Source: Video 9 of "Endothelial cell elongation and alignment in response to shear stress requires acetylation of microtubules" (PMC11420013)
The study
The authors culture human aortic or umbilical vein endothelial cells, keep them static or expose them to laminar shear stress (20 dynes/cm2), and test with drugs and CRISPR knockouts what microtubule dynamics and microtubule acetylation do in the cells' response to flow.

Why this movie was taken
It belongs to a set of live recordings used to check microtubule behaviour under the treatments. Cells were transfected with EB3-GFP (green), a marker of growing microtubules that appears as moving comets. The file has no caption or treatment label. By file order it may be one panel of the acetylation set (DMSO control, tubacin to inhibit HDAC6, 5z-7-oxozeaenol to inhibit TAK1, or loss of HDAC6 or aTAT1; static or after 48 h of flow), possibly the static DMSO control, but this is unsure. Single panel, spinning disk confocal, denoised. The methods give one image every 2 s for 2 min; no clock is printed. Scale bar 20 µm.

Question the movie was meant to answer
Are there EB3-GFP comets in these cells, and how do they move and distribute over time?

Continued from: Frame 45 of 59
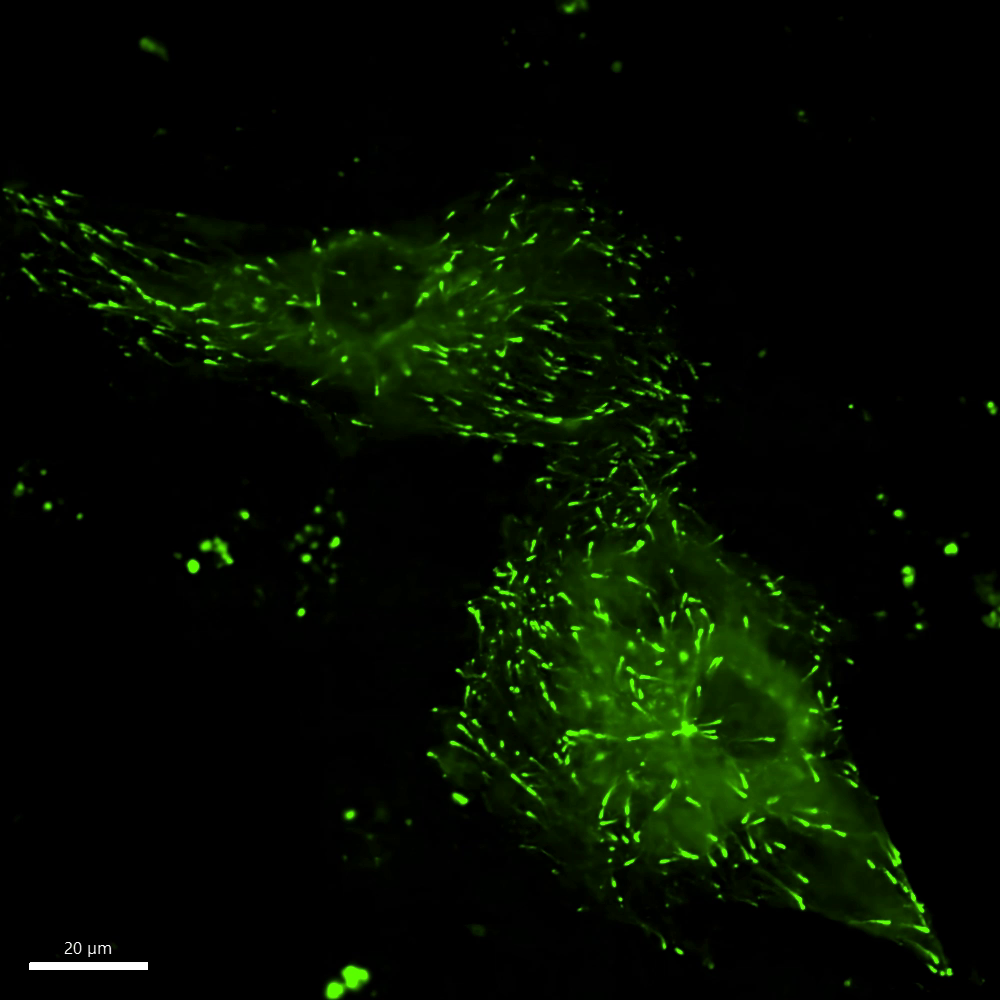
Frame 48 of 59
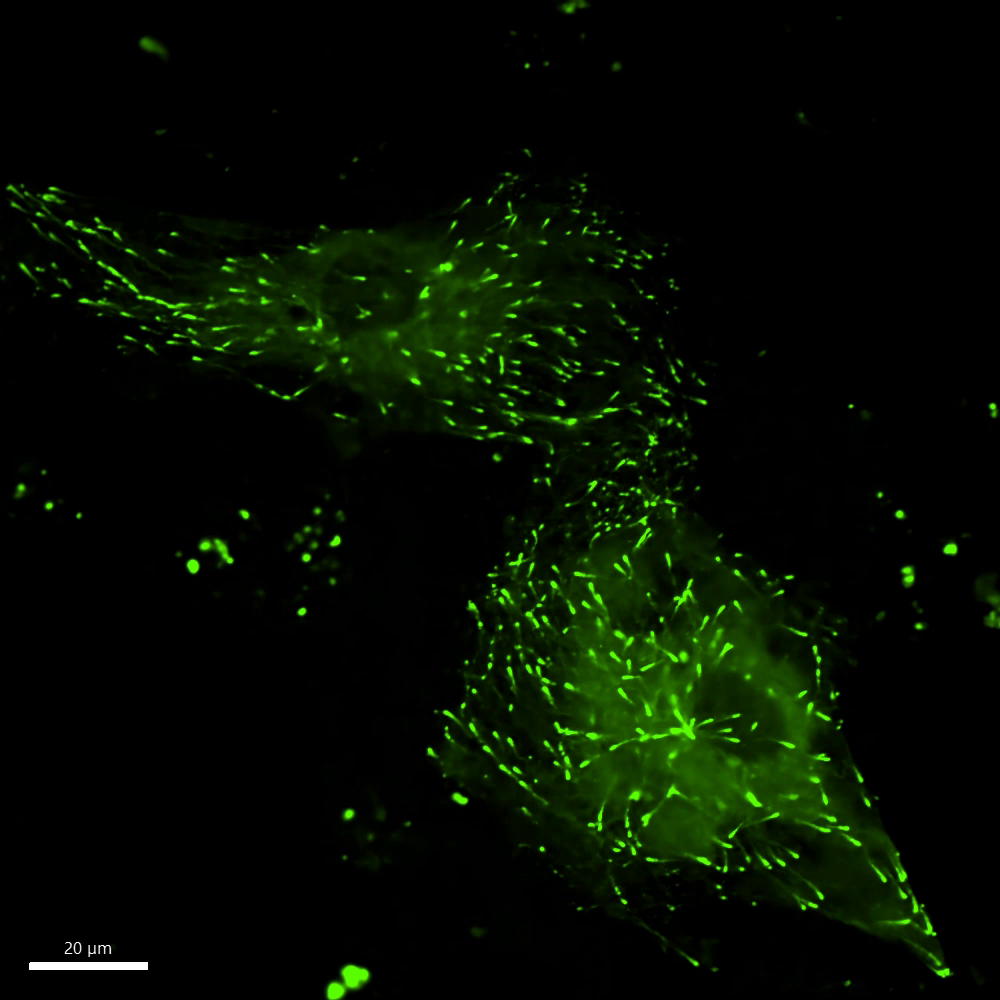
The lower cell's centrosome swings much of its new growth toward the nucleus. Short arms beside the fixed focus open into a fan of EB3 comets over the nuclear region, and the leading plus end gains about 3–3.5 µm (0.5–0.6 µm/s at 2 s per image). The file toward the free margin breaks into separate comets and spreads at its far end, so these microtubules probably share a path near the centre and then diverge. The sector facing the lower margin still receives almost nothing from the focus.

In the thin extension at that margin, a long comet advances about 3–4 µm, so plus ends re-enter it and the earlier fading was temporary. This brisk growth shows that slowing at the cell edge is not universal.

In the upper cell, comets trace a sharp bend at the lower edge, probably because growth from near the nucleus reaches the cortex and turns along it, though two crossing paths could look similar. Its file toward the contact persists, and a second, near-continuous file now leads to its far end, suggesting that successive tips share a track there too.

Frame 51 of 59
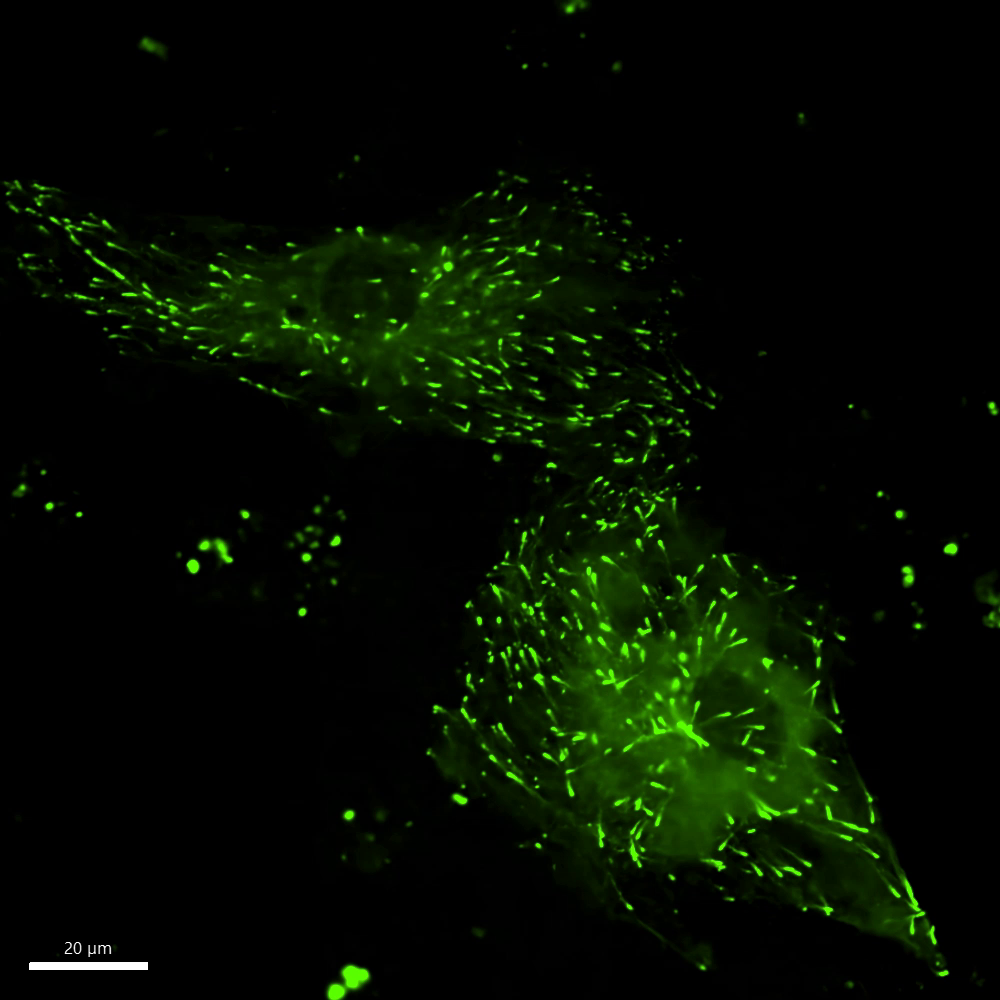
The lower cell moves a tight group of microtubule plus ends together beneath its nucleus, then spreads them. A stout EB3 signal there advances about 3–3.5 µm (0.5–0.6 µm/s at 2 s per image), the normal pace of growing tips, and splits into several heads fanning toward the tapering side. The signal is therefore a travelling cluster of comets, not a fixed source. Since a cluster opened in this region early on, plus ends probably travel a shared bundle and then diverge.

The centrosome keeps feeding the nuclear side: short arms renew the fan, and a bright arm grows from the focus along its lower flank. The file toward the free margin shortens, and the sector facing the lower margin stays sparse. In the thin extension, the comet nears the end and shrinks to a small spot as another follows, its advance falling to about 1.5 µm, so brisk growth there ends at the tip.

In the upper cell, the bend opens: one limb advances along the edge away from the contact while the limb from the nucleus breaks up. This modestly favours tips turning along the cortex.

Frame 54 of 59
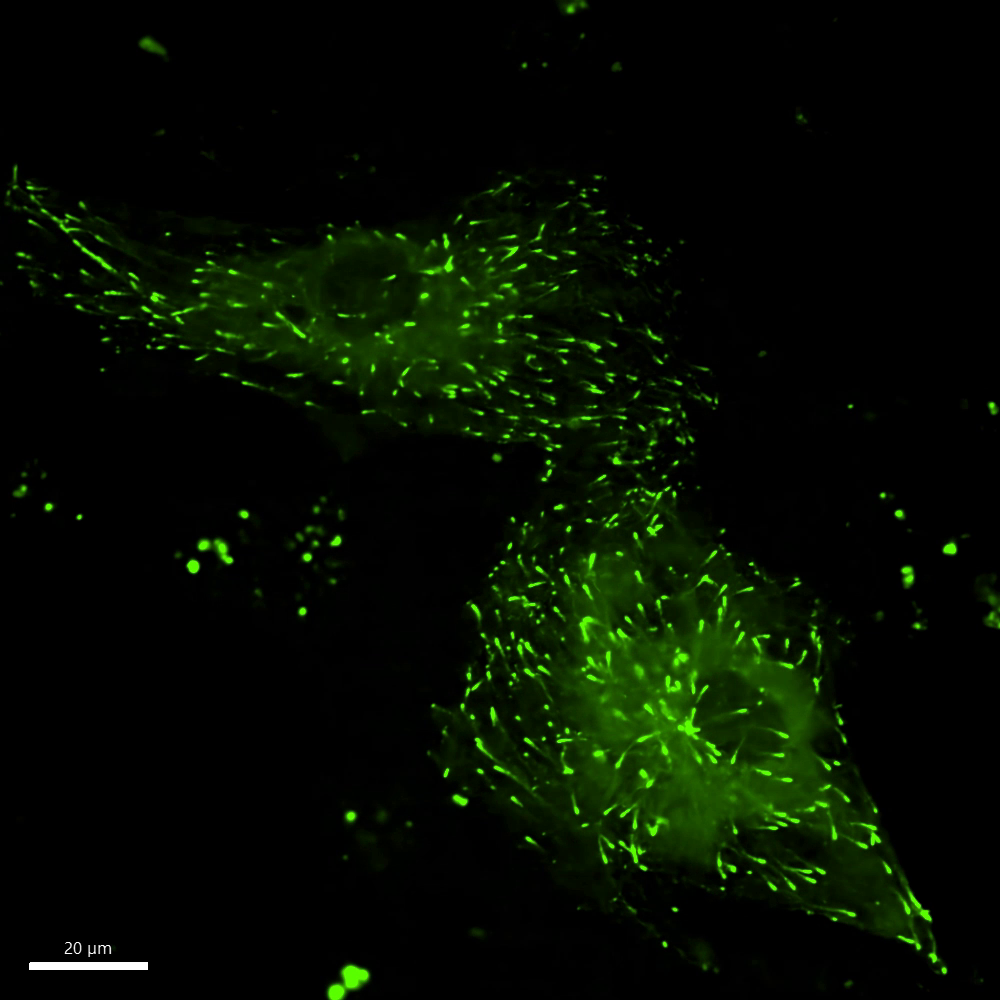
The lower cell's centrosome is seeding microtubules toward its lower margin again. Short EB3 arms point that way from the fixed focus and separate comets now occupy the formerly sparse sector, so the earlier lull was probably a gap in nucleation rather than a lasting loss of output. The arm on the lower flank of the nucleus breaks into a chain of outward-moving comets, and the clearest tips crossing the lower half of the nucleus gain about 3.5–4 µm (0.6–0.7 µm/s at 2 s per image).

Beneath the nucleus, the travelling cluster finishes opening into separate plus ends heading for the side margin, again favouring a shared path that diverges. In the thin extension, the spot at the end dims while another comet remains along its length, consistent with growth ending at the tip.

In the upper cell, comets along the lower edge move on, away from the contact. The near-continuous file to its far end persists, and plus ends fan or bend at the margin there, supporting a second guiding bundle. The small protrusion stays comet-free.

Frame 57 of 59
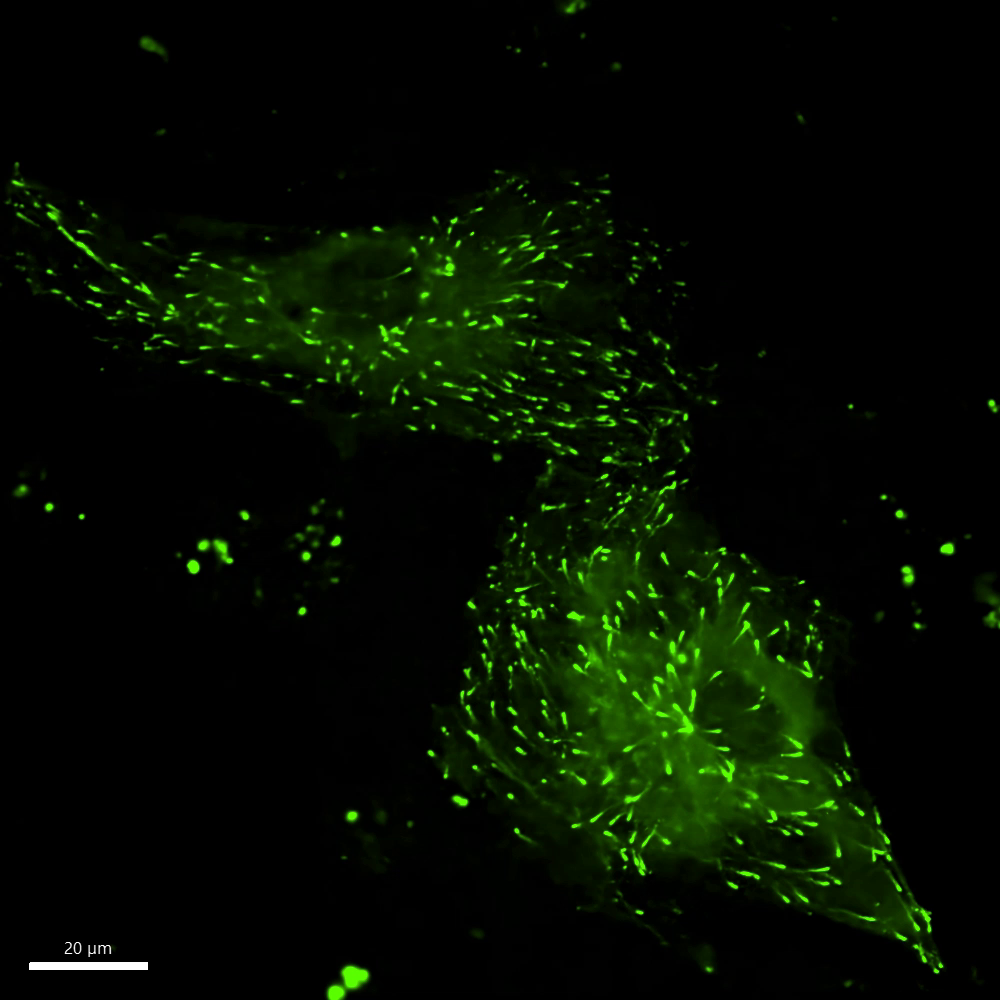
The lower cell's centrosome sends new growth toward the cell contact and free margin, while its supply along the lower flank of the nucleus pauses. The batch it had been sending along that flank detaches as a compact group of EB3 comets and moves out about 3 µm (roughly 0.5 µm/s at 2 s per image), leaving a gap behind. Long new arms meanwhile leave the fixed focus on the opposite side. Independent starts in changing directions would produce this as readily as clustered nucleation. Below the nucleus, plus ends continue toward the side margin. In the thin extension, the comet that was along its length reaches the end, which brightens again, while another follows.

In the upper cell, a cluster of short comets forms beneath the nucleus at the point from which its comets have repeatedly set out, strengthening the case for a perinuclear organizing site, probably a fainter centrosome or Golgi membranes. A bright round spot beside the nucleus also stays in place without a tail, as it has since the start, so it is more likely an aggregate or vesicle. The file to the far end persists, consistent with a guiding bundle.

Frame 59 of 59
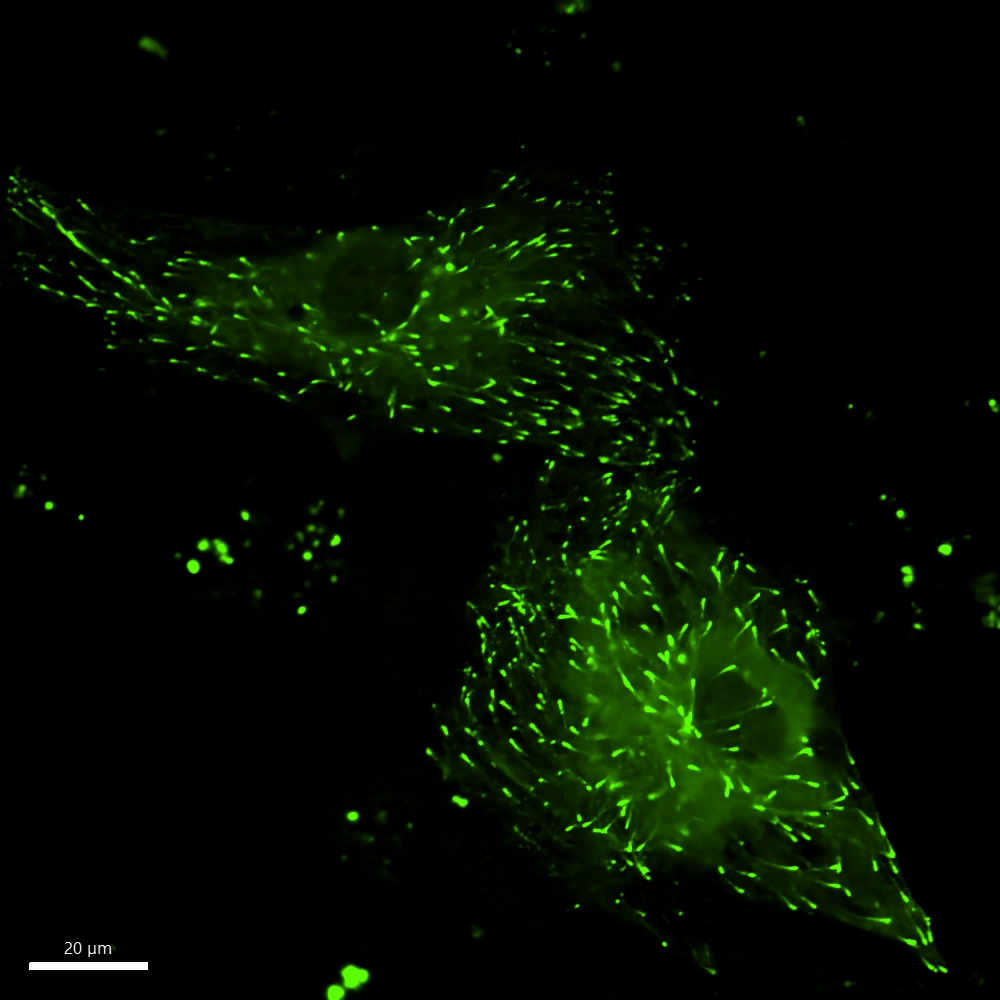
The lower cell's centrosome is still seeding microtubules as the recording ends, with new growth again crossing the nucleus. Four or so EB3 comets spread over the nuclear region, gaining about 1.5–3 µm (0.4–0.8 µm/s at 2 s per image), so growth rates differ even near the centre. Compact comets crowd and cross at the free margin, and a short streak remains at the end of the thin extension, where the last plus end arrived.

In the upper cell, the cluster beneath the nucleus opens into comets leading away from the same small focus, as expected of an organizing site rather than of tips crossing by chance. The spot beside the nucleus stays round and tailless, probably an aggregate. The file to the far end persists.

Overall, plus ends in both cells kept growing outward from a perinuclear point, from a conspicuous focus in one and a fainter one in the elongated cell. The outlines changed little, apart from the tapering tip, which drew back about 2 µm over the recording even as plus ends kept reaching it. Without a treatment label or comparison, this movie cannot show an effect of acetylation or flow.

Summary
Two endothelial cells kept microtubules growing throughout the roughly 116 s recording (59 frames, assuming 2 s each). EB3 binds newly added tubulin, so each comet marks a growing plus end and disappears when growth stops.

The cell with the tapering tip built a radial array from a focus beside its nucleus, probably the centrosome, which moved no more than about 1 µm. One cohort crossed over or under the nucleus at about 16–28 s, a full star formed at 64 s and spread by 70 s, and a long file ran toward the free margin at 88 s. The sector facing the lower margin was sparsely supplied from about 76 to 100 s, then refilled by 106 s. Tips within 18 µm of the focus grew at a median of about 0.45 µm/s, and those beyond 26 µm at about 0.3 µm/s.

The elongated neighbour grew microtubules mainly along its long axis at a similar pace (median 0.38 µm/s). Its comets also ran outward from one point beneath the nucleus, a fainter organizing site. Comets were replaced within seconds while the outlines changed little; the tapering tip drew back about 2 µm. Microtubules therefore turned over faster than the cells reshaped.

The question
Yes: EB3-GFP comets are abundant in both cells from first frame to last. About nine in ten tracked comets move outward from the perinuclear region of their cell. In the cell with the tapering tip this is clearest in frames 9–15, 33–36 and 45–59. They crowd and cross at the free margin, and some run along the edge (frames 24 and 33). In the elongated cell they move mostly lengthwise, toward both ends, with persistent files toward the contact and, from about frame 48, toward the far end.

The movie answers clearly whether comets exist and where they go. Speeds rest on the assumed 2 s interval; most tips grow at 0.2–0.5 µm/s and few exceed 0.6. The movie cannot show a treatment effect, because the condition is unknown and there is no labelled comparison.

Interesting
1. Centrosomal output looked patchy, with cohorts in some directions and a lull of about 25 s in another. Yet the times at which comets crossed a 7 µm ring around the focus were no more clustered than random starts, whereas simulated bursts of three would have stood out. Independent nucleation events are enough to explain the patchiness; weak bursts cannot be excluded with about 84 crossings in one cell. More cells, with centrosome and γ-tubulin markers, would test this.

2. Successive comets reused paths, including the elongated cell's files and a tight group that travelled beneath the other cell's nucleus and then diverged (frames 48–54). Existing bundles probably guide them. I am moderately sure. Imaging total tubulin with EB3, then staining acetylated tubulin in the same cell, would show whether the tracks are stable, acetylated microtubules.

3. Growth slowed with distance from the centrosome, and one group kept advancing until it was close to the margin, then slowed and faded (frames 39–45). It stayed brisk along one edge and partway into a thin extension (frames 33 and 48). Local cortical capture or resistance might differ. The slowing itself is well supported, its cause is not, since tilt and focus also affect comets. Volumetric tracking with adhesion or CLASP markers would test it.

